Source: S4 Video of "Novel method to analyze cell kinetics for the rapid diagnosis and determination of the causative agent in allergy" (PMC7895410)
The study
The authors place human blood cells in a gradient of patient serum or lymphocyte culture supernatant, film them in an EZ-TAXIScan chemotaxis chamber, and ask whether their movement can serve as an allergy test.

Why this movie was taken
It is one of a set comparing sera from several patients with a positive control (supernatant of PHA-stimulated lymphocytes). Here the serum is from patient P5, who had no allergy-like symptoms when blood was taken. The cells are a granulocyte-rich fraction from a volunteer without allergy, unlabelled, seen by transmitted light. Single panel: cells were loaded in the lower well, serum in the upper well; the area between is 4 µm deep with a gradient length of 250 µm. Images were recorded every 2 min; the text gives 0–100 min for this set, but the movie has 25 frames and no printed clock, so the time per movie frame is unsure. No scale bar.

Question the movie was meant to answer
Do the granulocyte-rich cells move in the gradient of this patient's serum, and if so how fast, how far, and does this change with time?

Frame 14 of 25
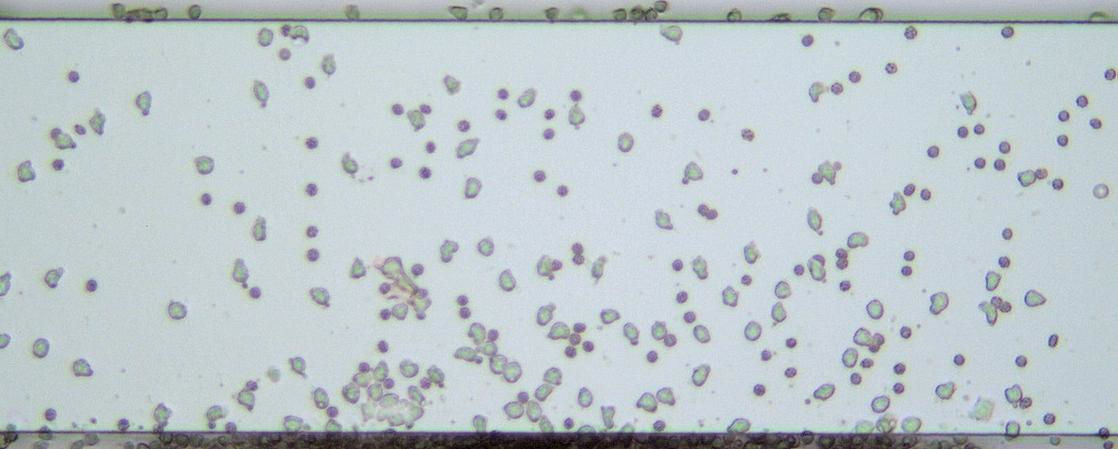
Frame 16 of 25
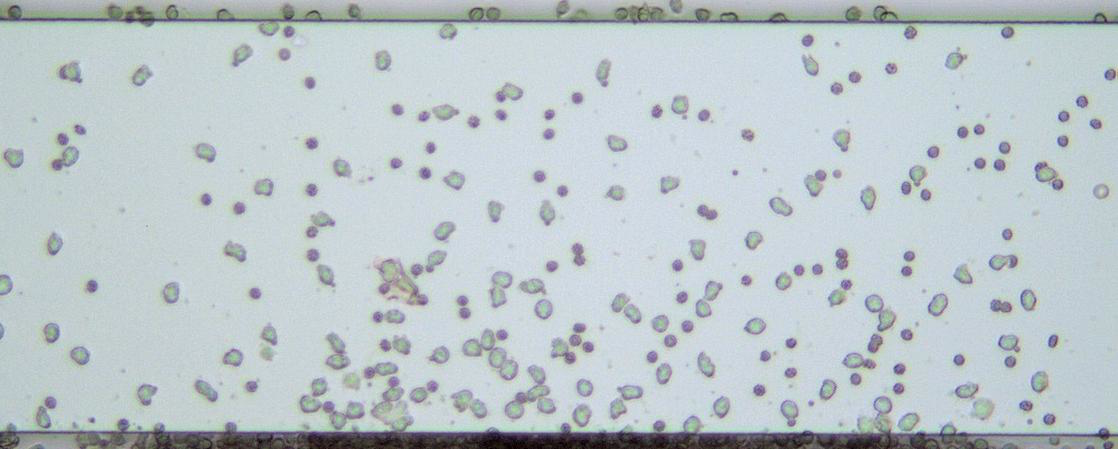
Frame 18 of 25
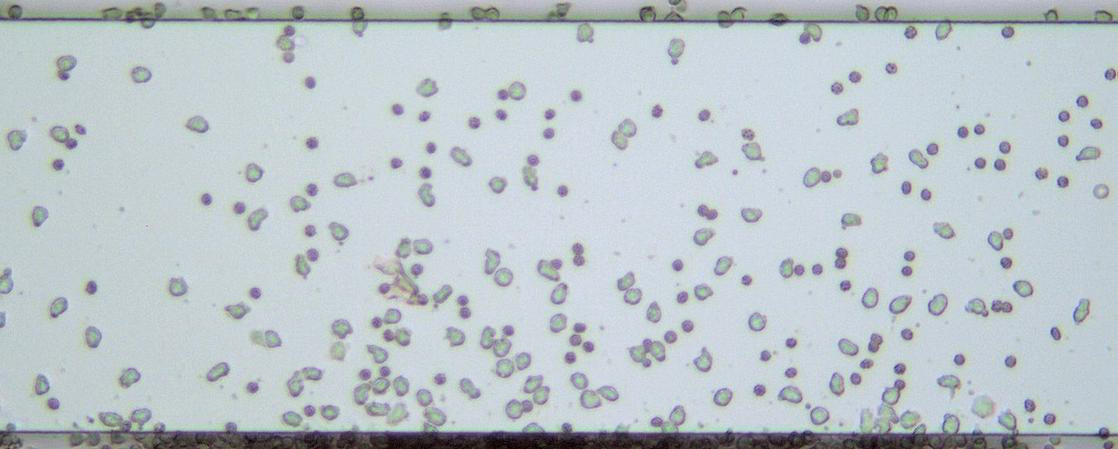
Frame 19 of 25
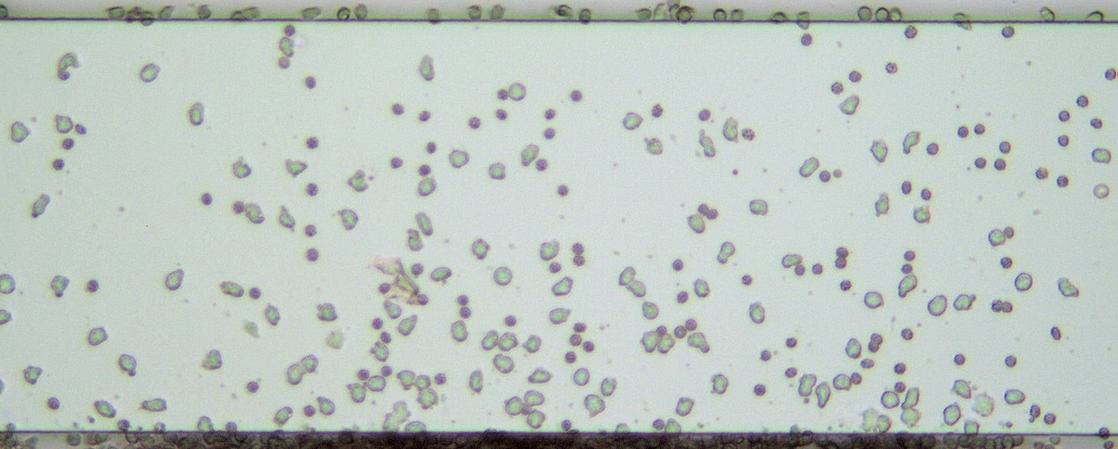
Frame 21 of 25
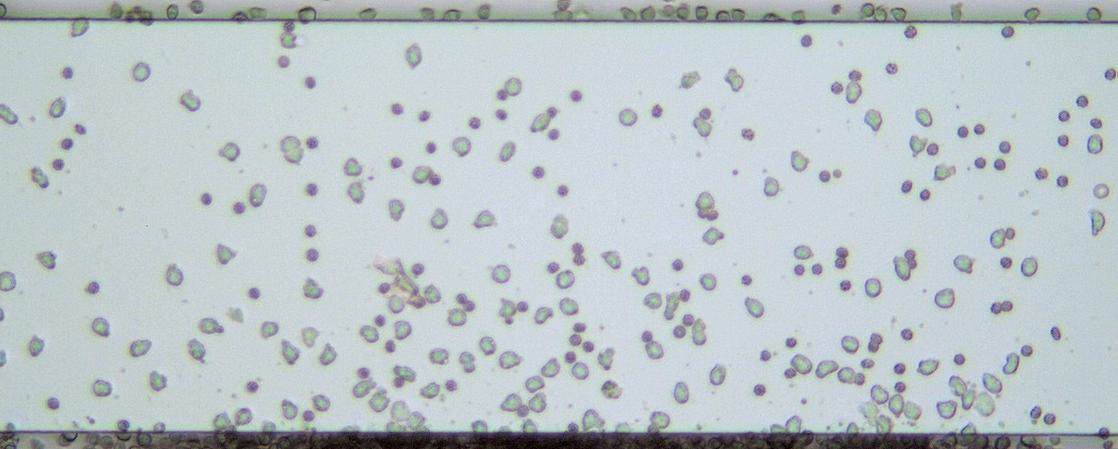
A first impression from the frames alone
The small pale body holds a steady, directed pace while whole granulocytes lose theirs. Seen in frames: a small, pale body without the usual dark rim advances by a similar small amount per frame toward the serum, about 5-6 µm on average in the earlier notes, with a slight sideways heading. Typical whole cells drop to about 3 µm per frame, so by the end the fragment-like body outpaces the typical cell. Nearby red cells stay fixed, which argues against flow. Established knowledge: nucleus-free neutrophil fragments have been reported to keep chemotactic ability. Inference: if this is such a fragment, a usable cue still exists when most cells have stopped, so the slowing would lie partly in the cells and not only in the gradient.

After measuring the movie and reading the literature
A small pale body keeps a straighter course
In a film of blood granulocytes creeping toward serum, one pale body about half the area of a normal cell moves steadily and almost straight for 12 frames while most neighbours zigzag and gain ground more slowly, but without a nuclear stain nobody can say whether it is a cell fragment or a small, thinly spread cell.

No test available on this film can show whether the body has a nucleus, so its identity stays open. What follows is one body in one movie.

A small pale body leaves the cell-loading edge and travels toward the serum, left of the debris strand. It can be followed from frame 14 to 25, and probably from frame 11, where it is darker and lies beside granulocytes at the ledge. It covers about half the area of a whole granulocyte and has about 40% of its integrated darkness, with no dark rim or bright green centre. In several frames it has a blunt front and a pointed rear.

It moves 6.0 µm per frame, varying by 18%, on a nearly straight path (0.98). Among 33 tracks in the same strip the median step is 4.5 µm and straightness 0.67, so net travel is 2.8 µm per frame. Six of 33 step at least as fast, four gain ground as fast, one has a higher net speed, and none is as straight. In frames 14-19 alone, two of 41 are as straight. Well-separated cells also zigzag, but they were located more coarsely than the body, and that effect was not measured. Nearby red cells stayed put, and contact with a granulocyte lasted three frames, so flow and towing are unlikely.

Two parts of the first reading fail. Whole cells have not stopped: steps shrink from about 8 to 4.5 µm per frame. And the body slows up-gradient too, by 16% against 26%. The contrast is straightness more than stamina.

A second, larger rim-less body also travels, but late on it goes mainly sideways, gaining 1.2 µm per frame toward serum. Both veer left, so persistent walking, rather than gradient reading, could explain the course. In S9, rim-less bodies up to whole-cell size and pale patches beside granulocytes suggest that thin spreading alone can remove the rim. The small size and missing centre favour a fragment, at roughly even odds. None of five other movies showed the same body, though crowded ones are a poor test.

Fig 1 and the passages read do not report it; the paper averages 10-16 chosen cells. Motile pieces of human granulocytes are long known as cytokineplasts; the nearest paper I opened describes them, and a 1989 title I could not open says they keep chemotactic function. This is an unproven further case of a known kind.

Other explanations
1. Thinly spread small whole cell (40%): not excluded without a nuclear stain.
2. Persistent walking rather than gradient reading (about 40%, concerns cause, not identity): both pale bodies drift left (-3.0 and -5.0 µm/frame, neighbours' median near 0), and the second gains only 1.2 µm/frame up-gradient in f19-25 while moving 5.8 net.
3. Towed by a granulocyte (<5%): contact only in f16-18; same pace alone in f19-25.
4. Flow or drift (<3%): red cells fixed within 1.2 µm.
5. Spread platelet or clump (about 5%): right order of size, but fast straight travel makes it unlikely (inference; not tested).
6. Defocused cell (<5%): neighbours at the same place are sharp.
7. Selection and tracking: it was singled out for being steady, and whole cells were tracked by a coarser method. In 18 well-separated tracks median straightness is still 0.67, maximum 0.92, against 0.98, so swaps do not explain everything; localisation jitter remains untested.

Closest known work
Nearest opened: PMC3694118 (passages), which describes cytokineplasts as motile cytoplasts from human PMN and likens them to rear extrusion by migrating cells. Same: motile pieces of human granulocytes. Differs: heat-made or torn by other cells, no serum gradient, no comparison with whole cells in one field.
PMC303736 (tried, not in the open collection; title seen in the reference list of PMC3694118): stored PMN cytoplasts 'retain chemotactic, phagocytic, and microbicidal function'. The closest prior claim, unread.
PMC13105093 (opened, passages): cytoplasts after vital NETosis in mice; their transmigration was minimal, which points against strong motility.
PMC12341899 (opened, passages): amoeba cytoplasts keep migration patterns; cites comparable movement of nucleated and enucleated leukocytes.
PMC4552846 (abstract only): anucleate leukocyte fragments bleb. PMC4529131 (tried, not available; title only).
What would be left as new: a spontaneously formed body compared with whole cells in the same serum gradient, one example, nucleus untested.

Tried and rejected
First detector picked halos round red cells; replaced by a filled-mask version. First cross-movie search gave no output; rerun faster. The movie detector misses pale bodies touching other cells, so absence in crowded S1 and S2 is weak evidence. Several S9 detections were static objects or hollow red cells, and its short moving links were not checked by eye frame by frame. Matching Fig 1D to movie frames by eye to fix the frame interval gave no secure match. Towing and flow tested and rejected. Not done: a DNA stain (impossible here), whole-cell tracking by the same centroid method, resolving the origin before f11.

